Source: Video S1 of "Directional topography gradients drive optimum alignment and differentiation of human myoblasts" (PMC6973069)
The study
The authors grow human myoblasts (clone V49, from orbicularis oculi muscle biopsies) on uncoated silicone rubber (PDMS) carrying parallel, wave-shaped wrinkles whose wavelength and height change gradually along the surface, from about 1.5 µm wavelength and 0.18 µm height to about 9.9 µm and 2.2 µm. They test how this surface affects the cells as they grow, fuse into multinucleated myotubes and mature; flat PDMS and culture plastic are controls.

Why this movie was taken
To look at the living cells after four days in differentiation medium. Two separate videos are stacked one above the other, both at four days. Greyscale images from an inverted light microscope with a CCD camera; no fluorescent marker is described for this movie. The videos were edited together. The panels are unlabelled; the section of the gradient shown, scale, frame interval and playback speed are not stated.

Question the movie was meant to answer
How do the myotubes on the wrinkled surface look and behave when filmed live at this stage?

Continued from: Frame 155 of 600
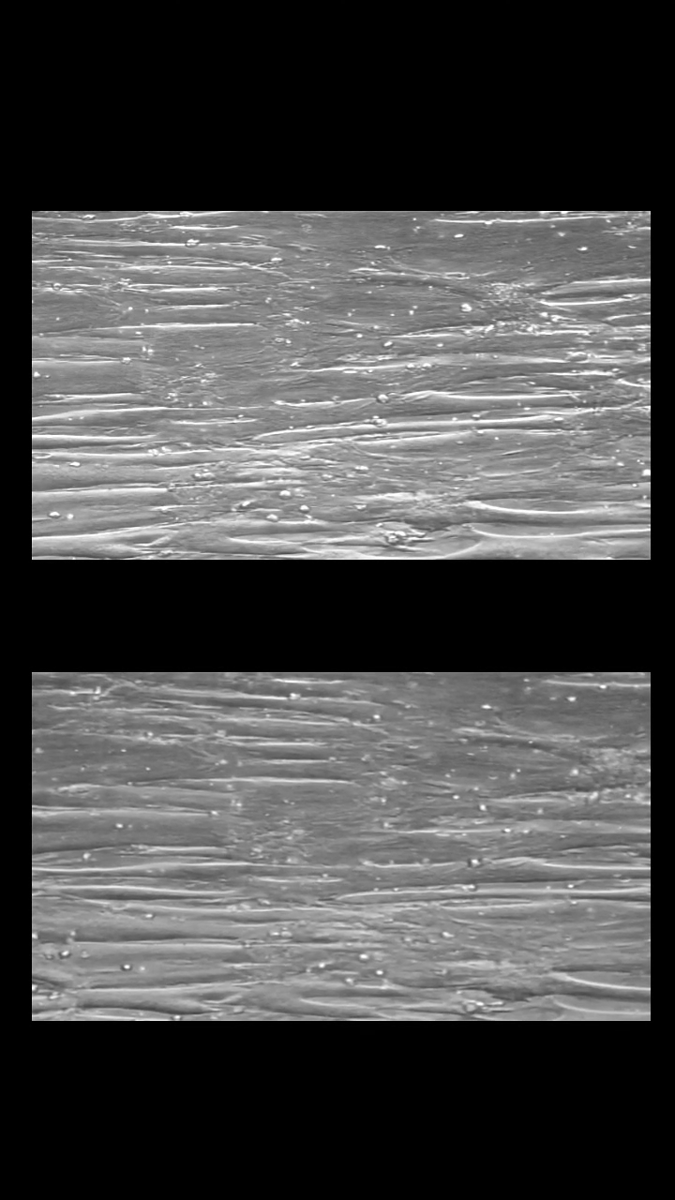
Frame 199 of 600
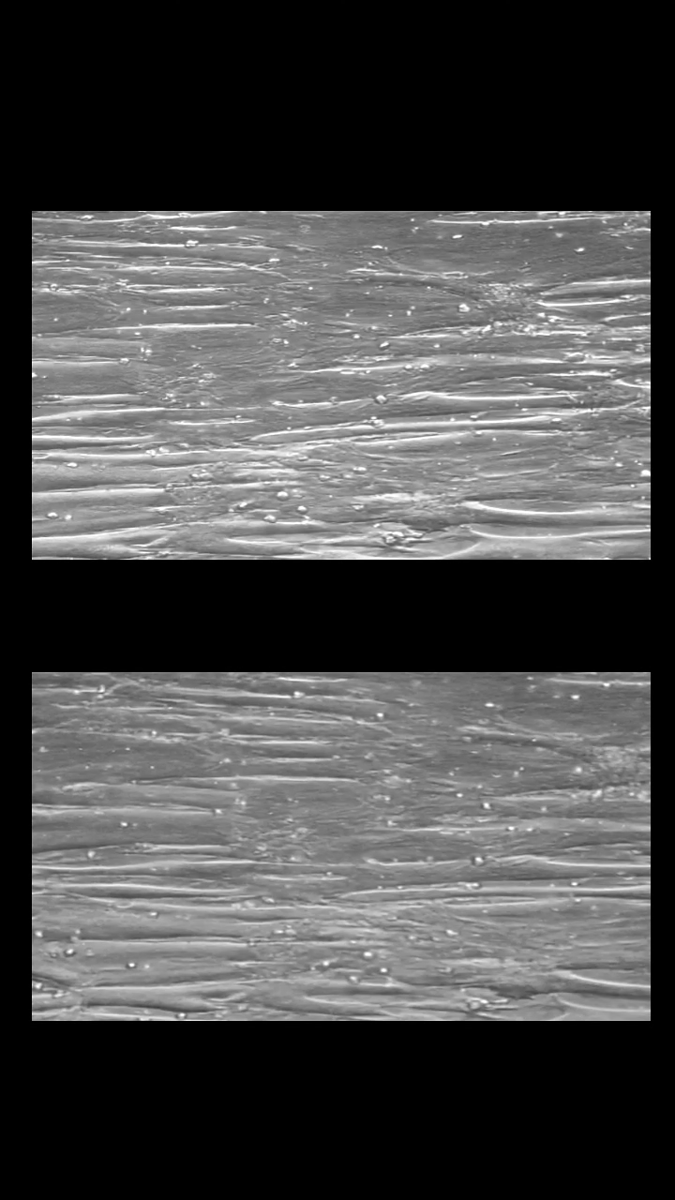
Beating continues without a missed contraction. After frame 155 the lower panel's myotubes finish one beat, contract again near frame 175 and start a third near 197. The upper panel's contract near 169–170 and 196–197. At frame 199 both are close to peak shortening, another chance meeting of the two rhythms.

Each contraction takes up roughly the same third of its cycle, leaving a long flat rest in between. That complete rest means that calcium is cleared and cross-bridges detach before the next trigger, so these are separate twitches and not a fused, tetanic contraction.

The slow opposite creep of the two panels along the axis carries on through beats and rests alike, and does not return, so it is drift and not pulling between tubes.

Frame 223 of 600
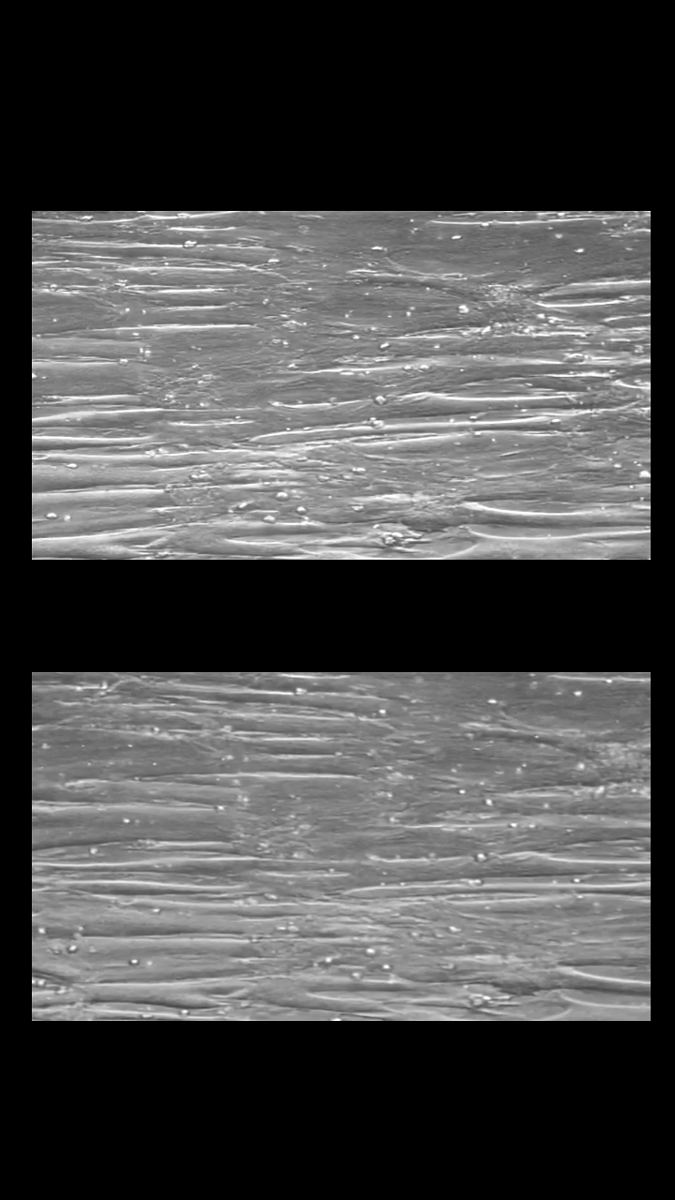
Both sets of myotubes relax from the beat caught at frame 199. The lower panel's contract again from about frame 219 and are at their peak by about 222–223, while the upper panel's are just starting at 223, so the shorter lower cycle has pulled ahead since frame 199.

Neighbouring tubes still differ in direction. One runs toward the patch of finer cells at its end as another slides away along the axis. Fibres shortening between different anchor points would do this: unattached or softer ends move, and stiffer ends hold. Direction is a property of each site, because it is the same on every beat.

The lower field also creeps obliquely as a sheet. That motion crosses the fibre axis and shows no recoil, so it is drift.

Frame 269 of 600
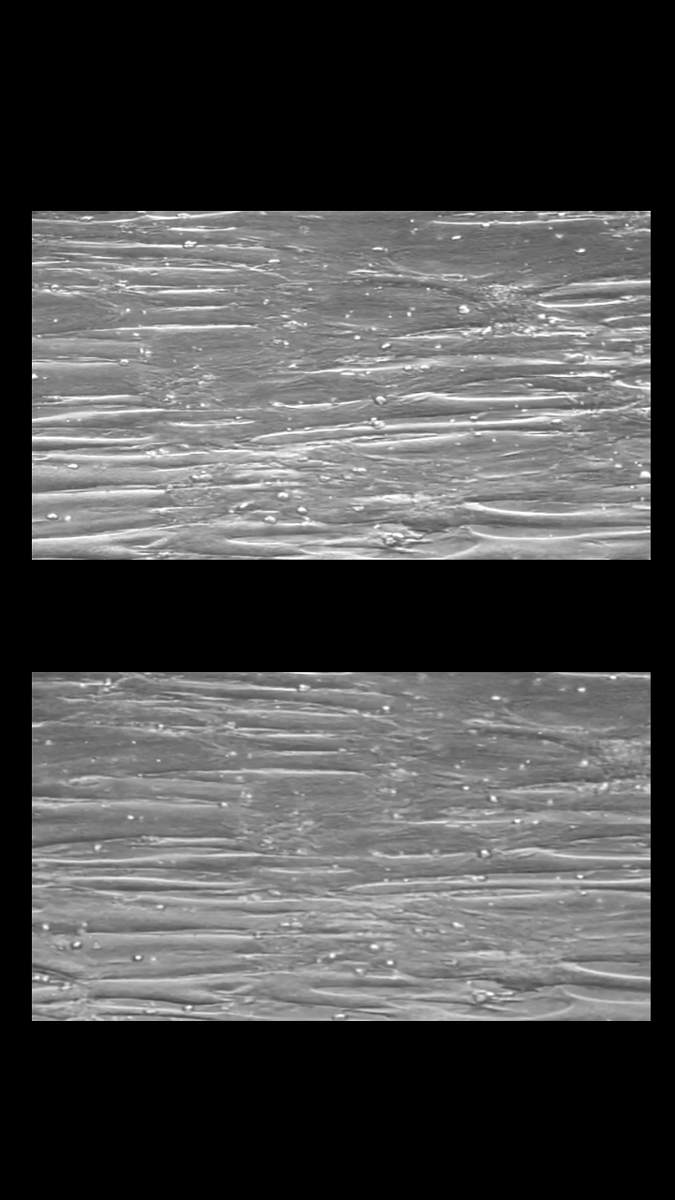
The myotubes beat on. The upper panel's go through the contraction starting at frame 223 and another near 250. The lower panel's contract near frames 241 and 263, and are relaxing from the latter at 269.

The tubes do pull on their anchors, again and again, and none can be seen to peel or slip. This is a modest test of adhesion, since the movement is small. On fibronectin-printed PDMS, differentiating mouse C2C12 cells typically came away within a week (PMC4924097); these human tubes on uncoated wrinkled PDMS are holding at day four, although a shorter time and another cell type make that only a loose comparison.

Between beats every tube comes back to its resting position within its neighbours. The oblique creep of the lower panel affects everything equally and remains drift.

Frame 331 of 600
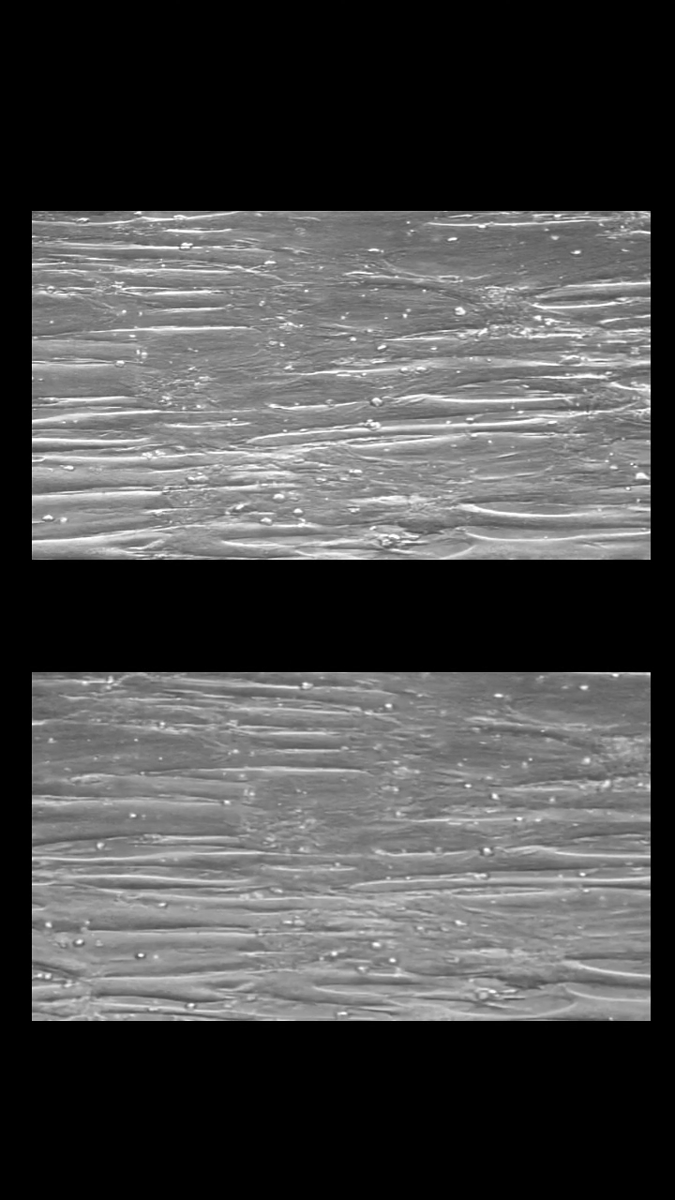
The rhythm holds into the second half of the movie. The upper panel's myotubes contract near frames 278 and 305, and the lower panel's near 284, 307 and 328–329, the last close to its peak at frame 331. In the upper panel, a cluster of rounded bodies can be followed sliding along the tube beneath it between frames 302 and 309, while bodies on adjacent tubes barely move, and sliding back by about 318. A fibre displacing its own cargo relative to its neighbours is direct evidence of contraction.

Separately, all of the upper panel's tubes, bodies and finer cells shift along the axis, mostly around frames 270–290. This does not recoil with the beat and includes tissue that barely twitches, so it is drift. The lower panel drifts the other way.

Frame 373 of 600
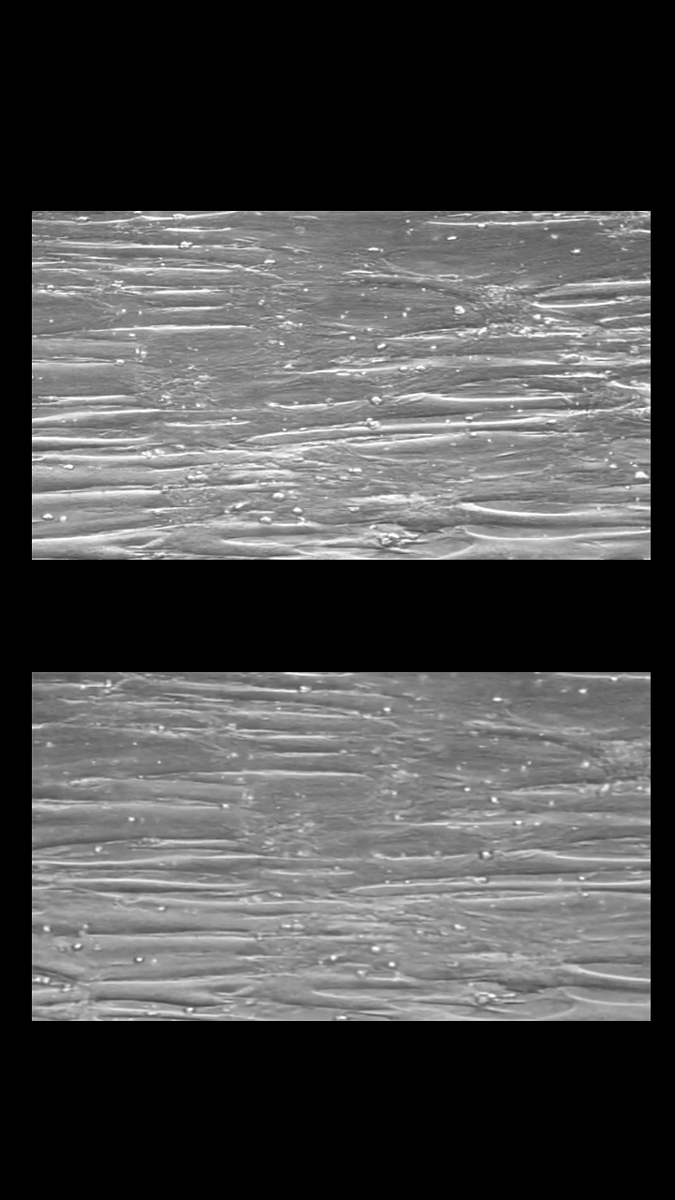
The myotubes go on twitching. The upper panel's contract near frames 332 and 359. The lower panel's relax from the beat under way at 331, contract again near 350 and start the next at about 372, so they are shortening at the last frame.

The beats show no clear loss of strength: sites move about as far as they did earlier, within several per cent from beat to beat. Nor do they grow. The tubes can evidently sustain this pace without fatigue over the time filmed, so calcium handling and energy supply appear to keep up.

The lower field also shifts crosswise late in the interval, tubes and finer cells together. The fresh contraction pulls along the fibres and starts only at the end, so it does not explain that shared movement, which is drift.

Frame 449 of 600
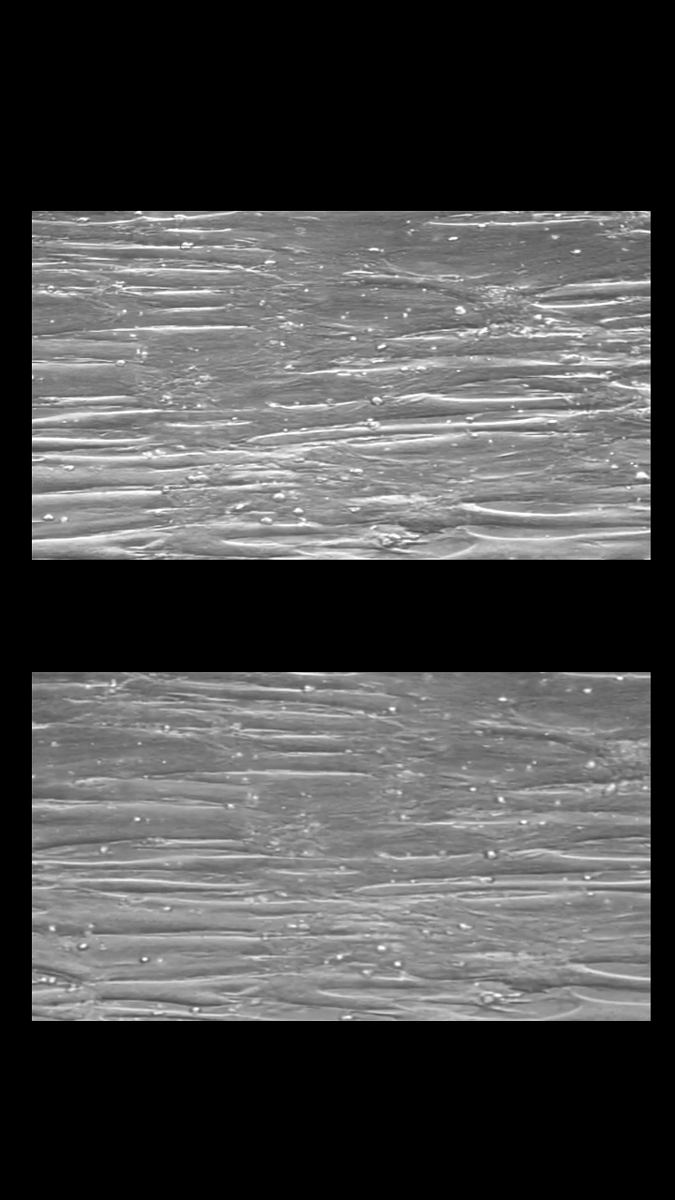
The myotubes contract three more times in the upper panel, near frames 387, 414 and 441, and in the lower panel near 394–395, 416 and 439, after finishing the beat begun at 372. The intervals hardly vary, staying close to 27 and 22 frames. A cell's own pacemaking usually wanders more than this, so the steadiness probably favours an external pulse, but it is not proof.

Both fields also wander over tens of frames. The lower panel moves further crosswise, returns past its starting point and creeps along the axis. The upper panel slides along the axis until about frame 418 and then comes back. That excursion is far slower than a twitch, is shared by all the tubes and bodies, and spans several beats, so it is drift and not a long contraction.

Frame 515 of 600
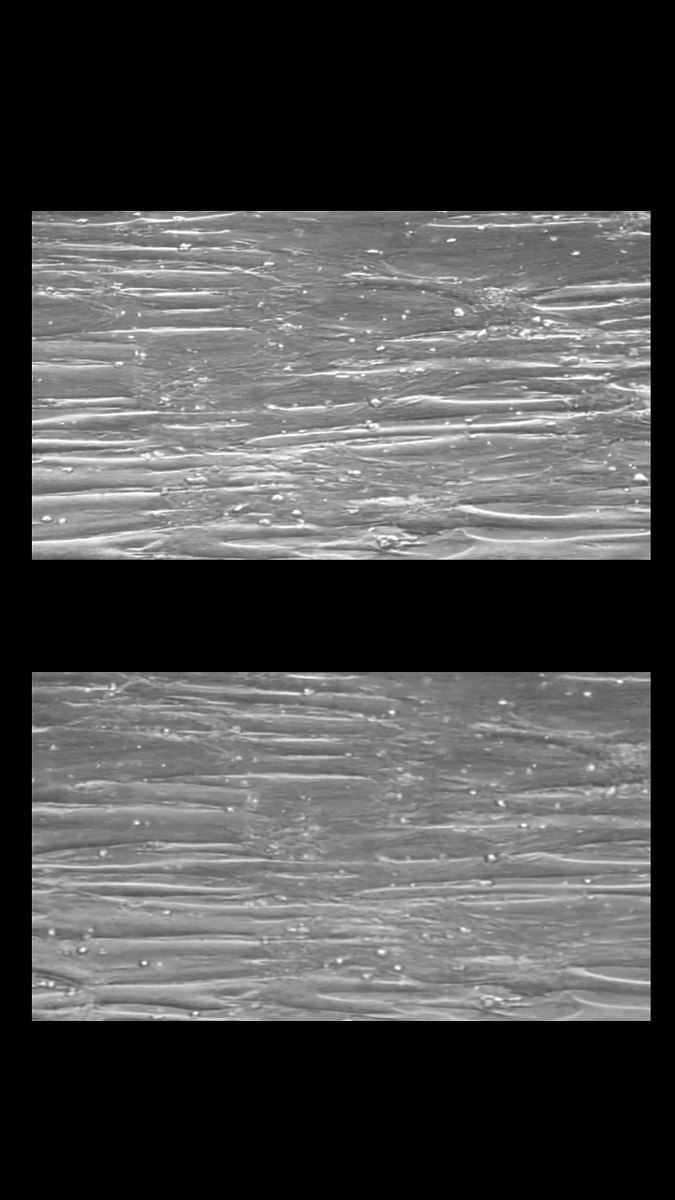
The myotubes hold their pace. The upper panel's contract near frames 468 and 495, and the lower panel's near 461, 483 and 505. Both are at or close to rest by frame 515. Some tubes and bodies move clearly with each beat, while others, including the long tubes near the middle of the field, move very little.

The quiet tubes may be less mature, may not be excited, or may pull as hard between firm anchors and so develop force with almost no shortening. Motion alone cannot choose between these. It does show that in the tubes that move, excitation, calcium release and force generation are coupled at this stage of culture.

The lower field's crosswise shift, late in the interval, and the upper field's smaller oblique one are shared drift.

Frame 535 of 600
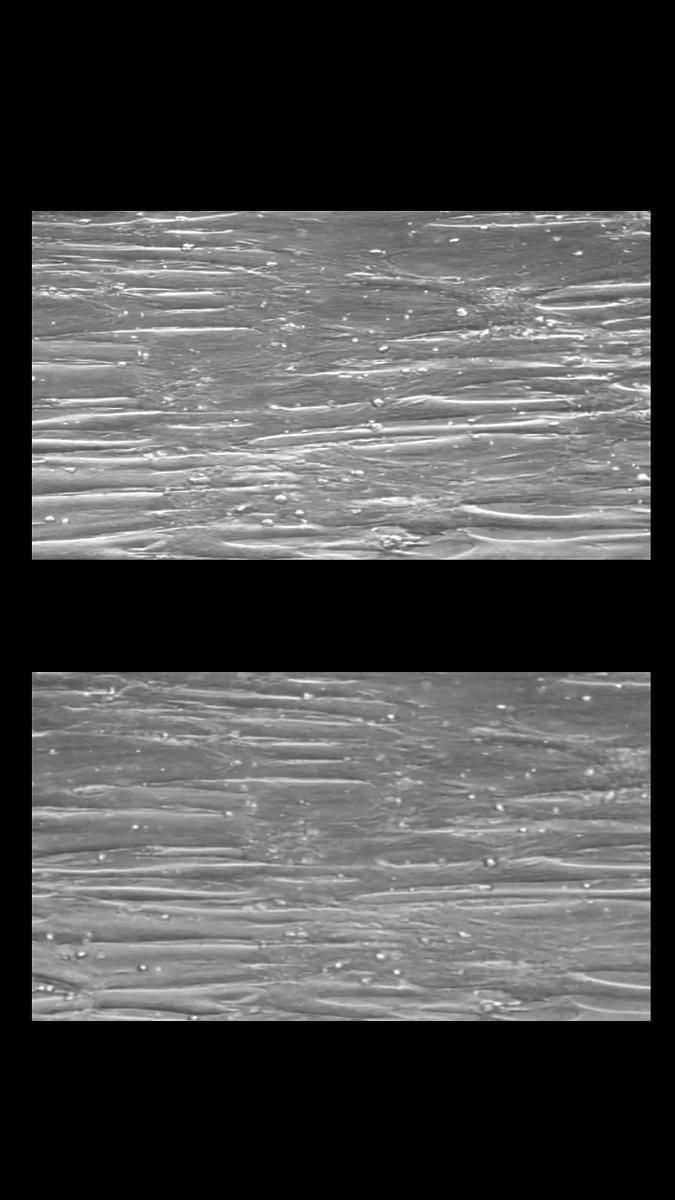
Each panel's myotubes beat once. The upper panel's contract from about frame 522, stay near their peak for a few frames and are back at rest by about 532. The lower panel's start at about 527–528, peak at 530–532 and are about two-thirds relaxed at 535.

The shape of the beat is like the earlier ones, a rise over four or five frames and a somewhat slower fall that tails off. Activation outpacing relaxation is usual for a muscle twitch, since calcium release is quicker than its removal.

The lower field continues to be carried crosswise, and the upper field moves a little along the axis. Tissue that twitches strongly and tissue that does not share these movements equally, so they belong to drift.

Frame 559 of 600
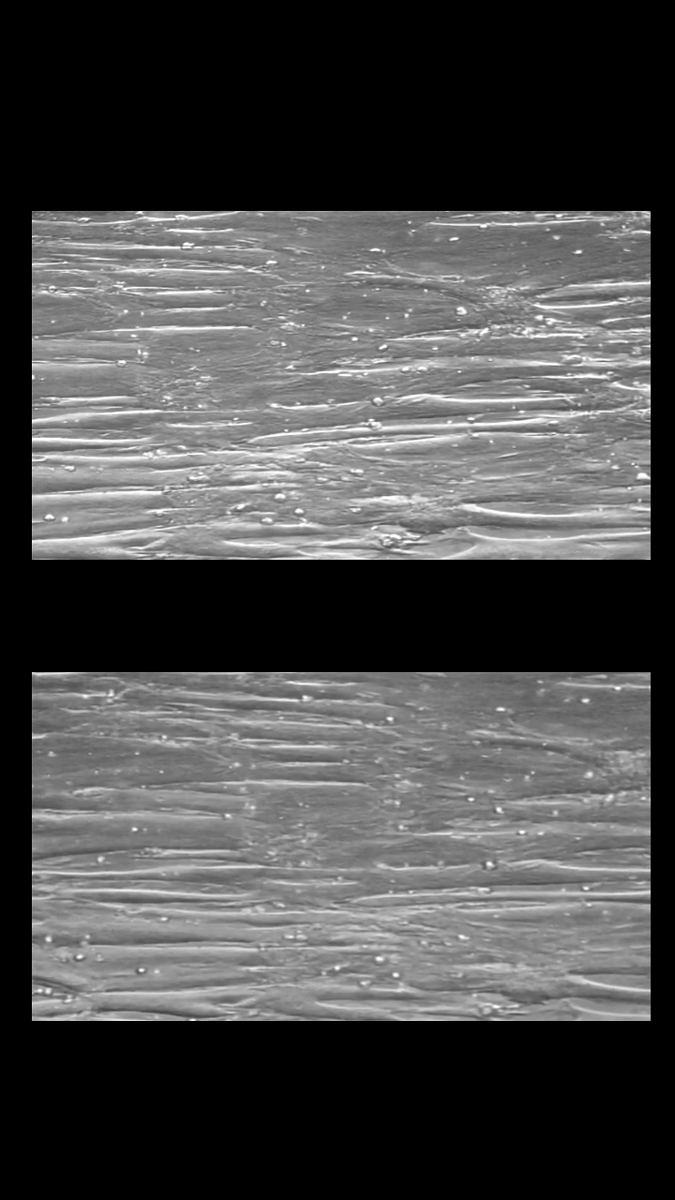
Both panels' myotubes beat at almost the same moment, the upper from about frame 548 and the lower from about 549–550. They peak near frames 552–553 and are nearly or fully relaxed at 559. This is again two rhythms passing through the same phase, not one panel driving the other.

In the upper panel, the uneven movement across the field is partly the twitch itself: tubes on the two sides of the field are drawn along different directions, and the patch of finer cells is pulled partly crosswise. The layer therefore shares out the load, with strong pullers, passive patches and well-held tubes side by side.

The lower panel's crosswise movement goes on without return, carrying everything together, as drift does.

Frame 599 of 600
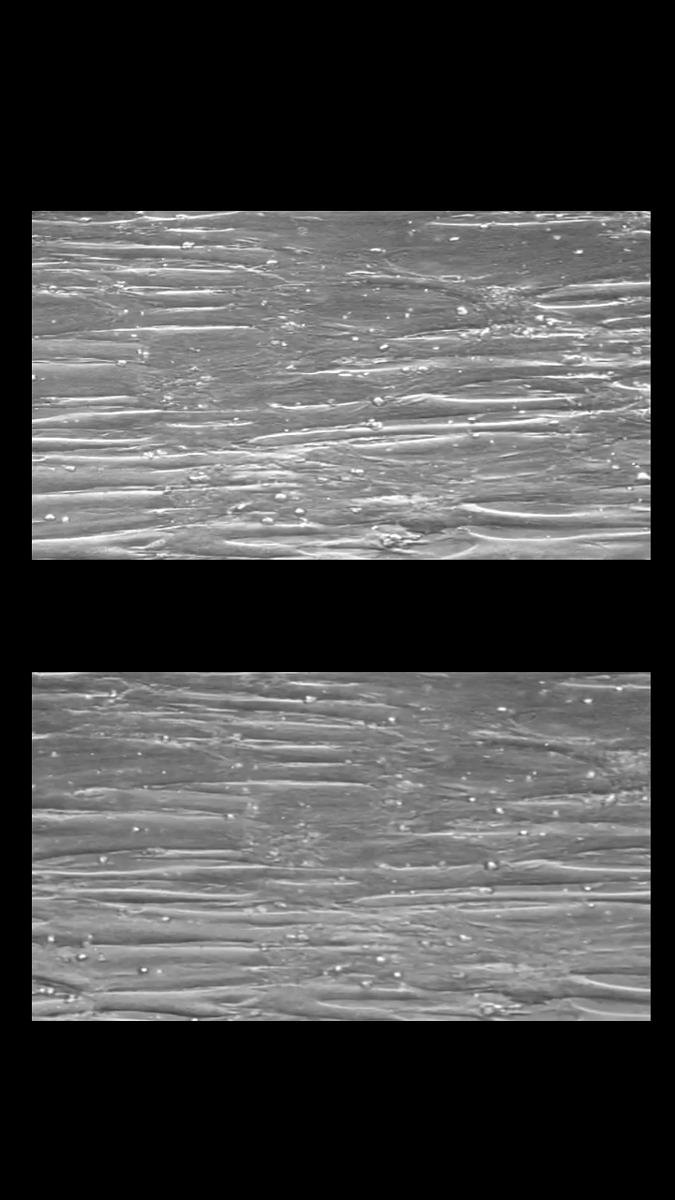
The myotubes are still beating as the recording ends. The upper panel's contract a last time near frame 575 and then rest. The lower panel's contract near 573 and again from about 594, so the final frames catch them shortened. In all, the upper panel shows 22 contractions and the lower about 28, counting those cut by the start and end, with little change in interval or strength.

The tubes keep their parallel order and attachments throughout, and I see no fusion or detachment. At day four these human myotubes on uncoated wrinkled PDMS are therefore contractile, with twitches close to simultaneous across the field. Whether they beat by themselves or are paced is not shown. Calcium imaging with and without any stimulus, or with a sodium-channel blocker, would tell. Without the flat control, the movie cannot credit the wrinkles with the contractility or the order.

